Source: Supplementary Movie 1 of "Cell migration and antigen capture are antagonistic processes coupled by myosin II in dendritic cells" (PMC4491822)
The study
The authors film immature mouse dendritic cells, grown from bone marrow, crawling in narrow microfabricated channels that mimic the confined space of tissues. They ask how the motor protein myosin IIA and the MHC class II-associated invariant chain (Ii) act in cell migration and antigen uptake.

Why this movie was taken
It follows myosin IIA in live cells with different levels of Ii. All cells carry a GFP knock-in on the myosin IIA heavy chain, so the signal reports where myosin IIA is. Three genotypes are stacked, one cell each: WT (top), Ii-/- (no Ii, middle) and CatS-/- (no cathepsin S, a protease that degrades Ii, so Ii builds up; bottom). The same three cells appear twice: upper half in inverted grey (darker = more signal), lower half in pseudocolour (apparently blue low, red high; no colour key is shown). Low-resolution epifluorescence, 20x objective, one image every 30 s, clock 0.0 to 18.5 min. Scale bar 10 µm. The channel walls and nuclei are not labelled.

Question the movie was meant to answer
How is myosin IIA distributed along each cell over time as it migrates, and does this differ between the three genotypes?

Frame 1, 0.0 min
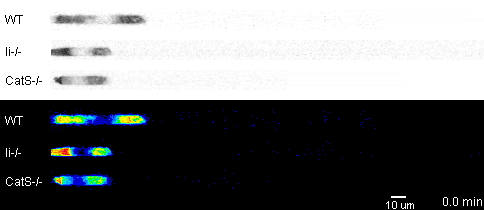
Immature dendritic cells patrol tissue while sampling antigen, and both tasks draw on myosin IIA. In confined amoeboid cells generally, its bipolar filaments pull on actin; contraction at the rear squeezes the cell body forward, while antigen uptake occurs mainly toward the front through macropinocytosis. The invariant chain (Ii), which chaperones MHC II into endolysosomes, was already linked to myosin II and to slower, unsteady migration in dendritic cells. Comparing cells with normal, absent or accumulated Ii asks whether Ii changes how myosin IIA is shared between the two ends.

At the start, all three cells fill their channels as elongated plugs, the WT cell about 60 µm long and the mutants about 40 µm. Each holds myosin IIA in two pools separated by a poor middle zone, possibly where the unlabelled nucleus excludes it. If the cells head into the empty channel, which a still cannot prove, the WT cell has strong pools at both ends, the Ii-/- cell is weighted to the rear, and the CatS-/- cell has a small bright rear tip plus a broader, moderate front pool. The GFP reports where myosin IIA is, not whether it is contracting, and one moment in single cells cannot yet establish a genotype difference.

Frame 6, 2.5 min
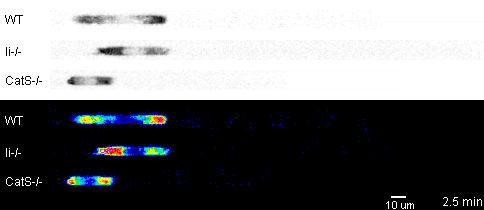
All three cells move into the empty channel, confirming the assumed front and rear, and myosin IIA gathering at the leading tip tracks with stalling. The Ii-/- cell keeps its myosin IIA at the rear throughout and advances steadily, about 39 µm (15 µm/min), trailing a thin tail as its back is pulled in; this fits rear contraction pushing the body forward. The WT leading edge slows from the start, gaining about 13 µm by 1.5 min and stopping by 2.0 min, while its rear keeps closing in at about 6 µm/min. Myosin IIA condenses at its tip progressively over the same period. The CatS-/- cell barely extends: its front pool gathers toward the tip by 1.0 min, with little change in the pool's total, while the rear closes in and shortens it from about 37 to 32 µm. The tip pool peaks at 1.5 min and has eased slightly by 2.5 min.

Tip myosin probably opposes protrusion by contracting cortical actin, though it could accumulate because the front has stalled, or serve antigen uptake: immature dendritic cells enrich actin and myosin at the front for macropinocytosis (PMC8487646). Macropinosomes are unlabelled here.

The Ii-/- cell now spans about 50 µm, so its earlier length was probably cut short by the image edge.

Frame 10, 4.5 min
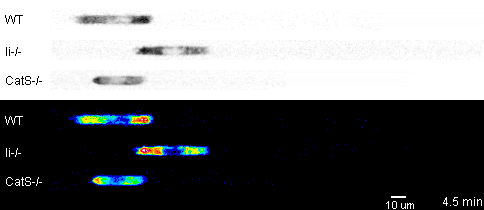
Loss of forward progress again goes with myosin IIA at the leading tip, and a cell that starts to move disperses it. The CatS-/- cell, stalled before, advances its front about 21 µm and its rear about 17 µm, lengthening to roughly 36 µm. The easing of its tip pool, already begun before the fast advance, continues to 4.5 min, leaving the rear tip densest. The pool spreads more than it leaves: the region ahead of the poor middle zone still holds at least as much myosin IIA as the region behind, so this cell moves without the strong rear bias of the Ii-/- cell.

The WT cell does the opposite: its myosin-rich front pulls back about 9-10 µm while the rear holds nearly still. Active retraction fits front actomyosin contraction better than passive accumulation at a stalled edge, although shortening could also concentrate the existing myosin. The rear has not extended, so this is not yet a reversal.

The Ii-/- cell keeps its rear pool and constant length at about 13 µm/min, although its front share rises modestly. Because the CatS-/- cell switches state, accumulated Ii evidently does not fix myosin at the front tip.

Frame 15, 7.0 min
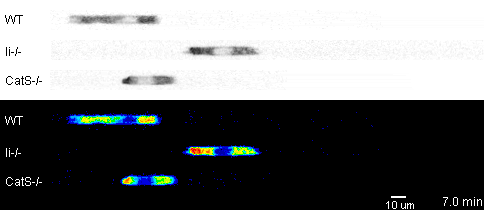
The WT cell shifts contents and myosin IIA toward its rear, then loosens its front hold. Its myosin-poor rear edge slides back about 3 µm by 5.0 min and about 4 µm by 5.5 min, then holds, while the front slips back slightly until 5.5 min and regains about 6-7 µm, lengthening the cell to roughly 60 µm. The compartment ahead of the poor middle zone shrinks early while the one behind it grows. From 4.5 to 7.0 min the rear gains about as much myosin IIA as the front loses, roughly a fifth of the front pool, with the total unchanged. Front contraction probably pushed cytoplasm into a soft rear, making this an abortive reversal. The front pool weakens from 6.0 min as the slow advance begins, clearly by 7.0 min.

The two mutants keep moving at nearly constant length, Ii-/- at about 13 µm/min and CatS-/- at about 8 µm/min. The Ii-/- cell evens out, its front gaining some of what its rear loses without slowing, so speed does not simply follow rear myosin. The CatS-/- rear tip pinches into a small, intense knob at 6.0-6.5 min, fitting local contraction, yet its broad front pool holds the larger share. Front myosin is therefore compatible with movement when it is spread out rather than packed at the tip.

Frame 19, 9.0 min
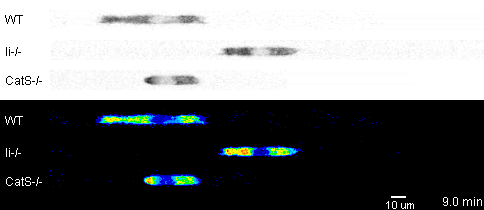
The WT cell repolarises into fast forward migration, extending its front before its rear catches up. Its front advances about 30 µm (15 µm/min), steadily throughout. The rear moves about 3-4 µm per 30 s at first and makes its largest step, about 9 µm, in the last 30 s, so the cell stretches from about 60 to 72 µm, then shortens to about 70 µm. A myosin-poor tip pushes ahead of the front pool by 7.5 min; that pool has already lost much of its earlier density. It thins further to 8.5 min and partly recovers at 9.0 min.

The myosin IIA ahead of the poor middle zone hardly changes in total during this advance, so the late thinning is mostly dilution as the front lengthens; the actual loss came earlier, during the slow advance and the shift of contents rearward. Reduced front contraction may therefore have permitted the breakout, with actin growth or pressure, both unseen, driving it. Late rear retraction fits contraction there, though tension from the stretched body could contribute.

The Ii-/- cell stays moderately rear-weighted at about 13 µm/min. The CatS-/- cell moves at 7-8 µm/min with a small, dense rear tip but more myosin IIA in its broad front pool, so rear weighting is not required for steady movement.

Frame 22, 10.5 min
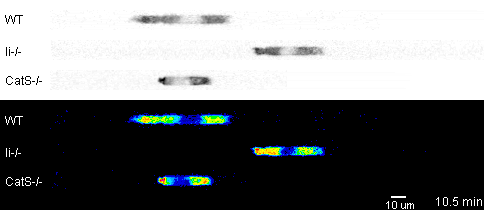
The CatS-/- cell slows as the myosin IIA in its front pool gathers toward the leading tip. Its leading edge covers about 4, 3 and 2 µm in successive 30 s steps. The front strengthens by 10.0 min and more at 10.5 min, although the pool's total hardly changes and the cell barely shortens; probably existing myosin concentrates at the front cortex rather than arriving from the rear. The rear tip meanwhile condenses into a small, intense focus while the rear as a whole gains little. Two strong ends may be pulling against each other, though a slowing front could also let myosin gather, or it may assemble around macropinosomes: at 10.0 min the front pool rims a small poor spot, suggestive but near the resolution limit.

The WT cell completes its step: until 10.0 min its rear outpaces its front (about 15 versus 10-11 µm), shortening it to roughly 66 µm as the rear peak strengthens, which fits rear contraction. Its front pool also recovers, yet the front keeps advancing at 10-13 µm/min, so front myosin alone does not stop a cell.

The Ii-/- cell stays rear-weighted and still moves at about 12 µm/min.

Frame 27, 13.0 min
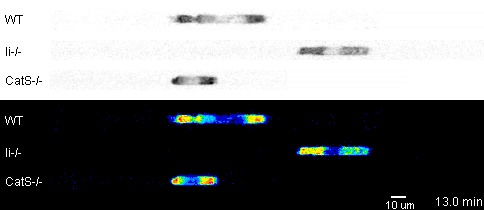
The CatS-/- cell returns to its tip-enriched, shortened state. Its leading edge gains about 2 µm by 11.0 min, then stalls until 12.0 min, while the rear keeps closing in, shortening the cell from about 36 to 32 µm. Myosin IIA concentrates at the front tip, most sharply at 11.5-12.0 min; the intense rear focus eases at 11.0 min but the rear pool then strengthens too. By 13.0 min both ends are denser by about the amount shortening alone would produce, so compression explains much of the rise, and only the sharp tip focus suggests local gathering. The front pool softens during an advance of just over 1 µm at 12.5 min, then sharpens as progress stops, although this is close to the resolution limit.

The WT cell condenses myosin IIA at both ends around a myosin-poor middle, with little change in length; its rear pool narrows to a waist, clearest at 13.0 min, behind which the densest myosin sits, fitting local rear contraction. Its front pool strengthens by 12.5 min, while still advancing, then progress drops to about 3 µm in the last 30 s. This order favours myosin restraining the front, but one slow step does not establish a stall.

The Ii-/- cell remains rear-weighted and steady at about 12 µm/min.

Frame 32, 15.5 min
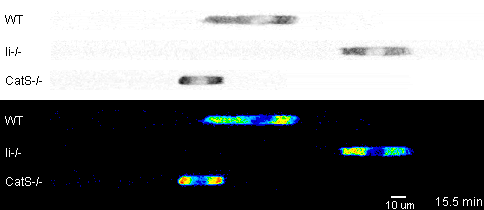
The WT cell keeps migrating with a dense front pool, so the slow step at 13.0 min did not become a stall. Its front pool peaks at 13.5 min while its rear pool weakens and spreads, although the longer rear still holds more myosin IIA in total. Both ends gain about 20-22 µm (8-9 µm/min). A myosin-poor tip extends ahead at 14.5 min as the front pool eases, but the next steps are short, so a poor tip does not always lead to a breakout. Front enrichment may slow a cell without stopping it; actin protrusion and contractile activity, both unseen here, probably matter too.

The Ii-/- cell concentrates myosin IIA into a rear focus by 14.0-14.5 min. A neck forms just ahead of it, clearest at 15.0 min, and by 15.5 min the bulb has merged into a more even rear pool. This fits local rear contraction, yet speed stays near 11 µm/min.

The CatS-/- cell creeps only about 4 µm at constant length, both ends enriched, perhaps pulling against each other. Its balance nevertheless changes: the rear pool strengthens steadily while the front tip stays dense, bringing the two to near equality. Constant length and total signal rule out compression or brightening, so myosin IIA is probably being gained by the rear before any faster movement.

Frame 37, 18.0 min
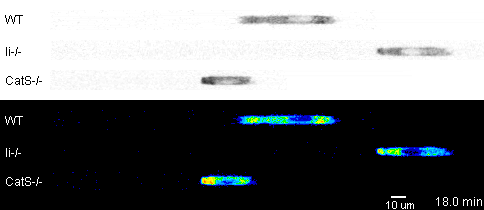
The CatS-/- cell completes a rearward shift of myosin IIA and migrates again. Its rear pool keeps building and overtakes the front by 16.0 min, while the leading edge still gains only about 1 µm per 30 s. At 16.5 min a small myosin-poor tip pushes ahead as front progress rises to about 2.5 µm and the front pool starts to thin; by 17.0 min the front moves 5 µm per 30 s and has lost about a quarter of its density. Both ends then run at about 8-10 µm/min, the cell lengthens from roughly 31 to 34-35 µm, and the front focus largely disperses by 18.0 min. Rear build-up therefore precedes acceleration, while front loss and protrusion go together within the 30 s sampling. Growing rear contraction may drive the start, with the front weakening as it yields. Slight lengthening cannot dilute the front this much, and the cell's total signal stays constant, so myosin IIA probably moves from front to rear.

The WT cell travels about 25 µm at nearly constant length, its compact front pool staying densest but weakening at 18.0 min; its rear pool condenses briefly at 17.0 min. The Ii-/- cell stays rear-weighted at about 10-11 µm/min; both its pools dim together, so this is probably bleaching or focus rather than redistribution.

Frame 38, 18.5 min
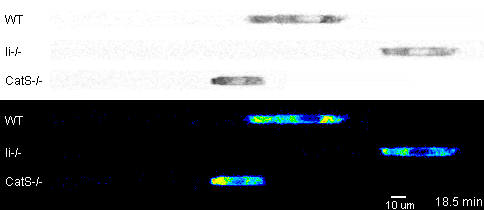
The CatS-/- cell completes its switch into fast migration. Both ends advance about 6-8 µm in 30 s, roughly 14 µm/min and as fast as the Ii-/- cell's usual pace. Myosin IIA stays concentrated in a broad rear pool, and the front pool thins to a diffuse remnant. Rear contraction probably now drives the body forward with little opposing pull at the front.

The WT cell continues forward, a diffuse tip reaching ahead of a front pool that is still compact but weaker than before; most of its myosin IIA now lies behind the poor middle zone. The Ii-/- cell moves on without a clear change; its lower signal affects both ends alike.

Across the movie, the Ii-/- cell never built a dominant front pool and never stopped, whereas the WT and CatS-/- cells packed myosin IIA at the front tip and released it. This fits published work in which Ii recruits myosin II to the front, favouring macropinocytosis over speed (PMC10401043), but intermittently rather than permanently. One cell per genotype cannot establish that, the WT cell shows that front enrichment need not halt migration, and antigen uptake is not visible here.

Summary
Confined dendritic cells divide myosin IIA between two ends. Rear contraction probably pushes the body forward, while myosin packed at the front tip can oppose protrusion without always stopping it. The Ii-/- cell stays rear-weighted and advances about 230 µm in 18.5 min (roughly 12 µm/min) without stopping. The WT cell covers about 130 µm in phases. It stalls by 2.0 min, pulls its myosin-rich front back by 4.5 min, slides its rear back about 4 µm by 5.5 min, breaks out at 7.5-9.0 min and retracts its rear by 10.0 min. From about 13 min it keeps migrating with a compact, dense front pool, although its long rear holds more myosin in total. The CatS-/- cell covers about 100 µm, alternating between tip-enriched, shortened pauses (1.0-2.5 and about 11-16 min) and movement. Its first run (3.0-9.5 min) has a spread front pool that still holds the larger share; only the last (16.5-18.5 min) is clearly rear-weighted. The GFP reports myosin's location, while its contractile activity and the actin it pulls on remain unseen.

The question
The movie answers this partly. Each cell has two pools around a myosin-poor middle, probably the nucleus. Front-tip enrichment comes and goes in WT (4.5 and 13.5 min) and CatS-/- (1.5 and 11.5-15.5 min), while Ii-/- remains rear-weighted, strongly until about 3 min and moderately from 6 min. Its late fading is general dimming: it loses about a third of its signal after 9 min with little change in balance. The difference fits published work in which Ii recruits myosin II to the front, raising macropinocytosis and lowering speed (PMC10401043). In the study's higher-resolution movie, myosin IIA outlines front vacuoles in a WT cell and is faint at the front of an Ii-/- cell, which agrees. CatS-/- also becomes rear-weighted, so excess Ii does not lock myosin forward. One cell per genotype cannot establish a genotype difference, and cathepsin S has substrates besides Ii. Comparing brightness between cells is unsafe without a stated scale.

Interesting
First, redistribution can precede fast movement. The CatS-/- rear gains myosin for about 3 min at constant length before acceleration at 16.5 min, and the WT front loses nearly a third of its pool between 3 and 7 min, before its breakout. Rebalancing contraction may permit the start. I am moderately confident: total signal is steady, but the front-rear boundary is approximate and there are two episodes. The first CatS-/- restart showed no such rear build-up. Fast imaging of actin with myosin, plus local photoactivation of RhoA at either end, would test cause.

Second, the WT rear edge slips backward at 5.0-5.5 min while its front is myosin-rich, without reversing, and the compartment behind the poor middle zone enlarges. Front contraction may drive cytoplasm into a soft rear, showing that polarity resists brief pressure. The slip is small but consistent, its cause speculative. Tracking cytoplasmic flow and active RhoA would help, as would ablating the front cortex.

Third, pinched or narrowed rears appear in all three cells (CatS-/- at 6.0-6.5 min, WT at 11.0-13.0 min, Ii-/- at 14.0-15.0 min), and the Ii-/- neck barely changes its speed. Local rear contraction may exceed what propulsion needs, or friction may set the speed. Confidence is low at this resolution. Phospho-myosin light chain imaging, graded ROCK inhibition and altered wall coatings could separate these.

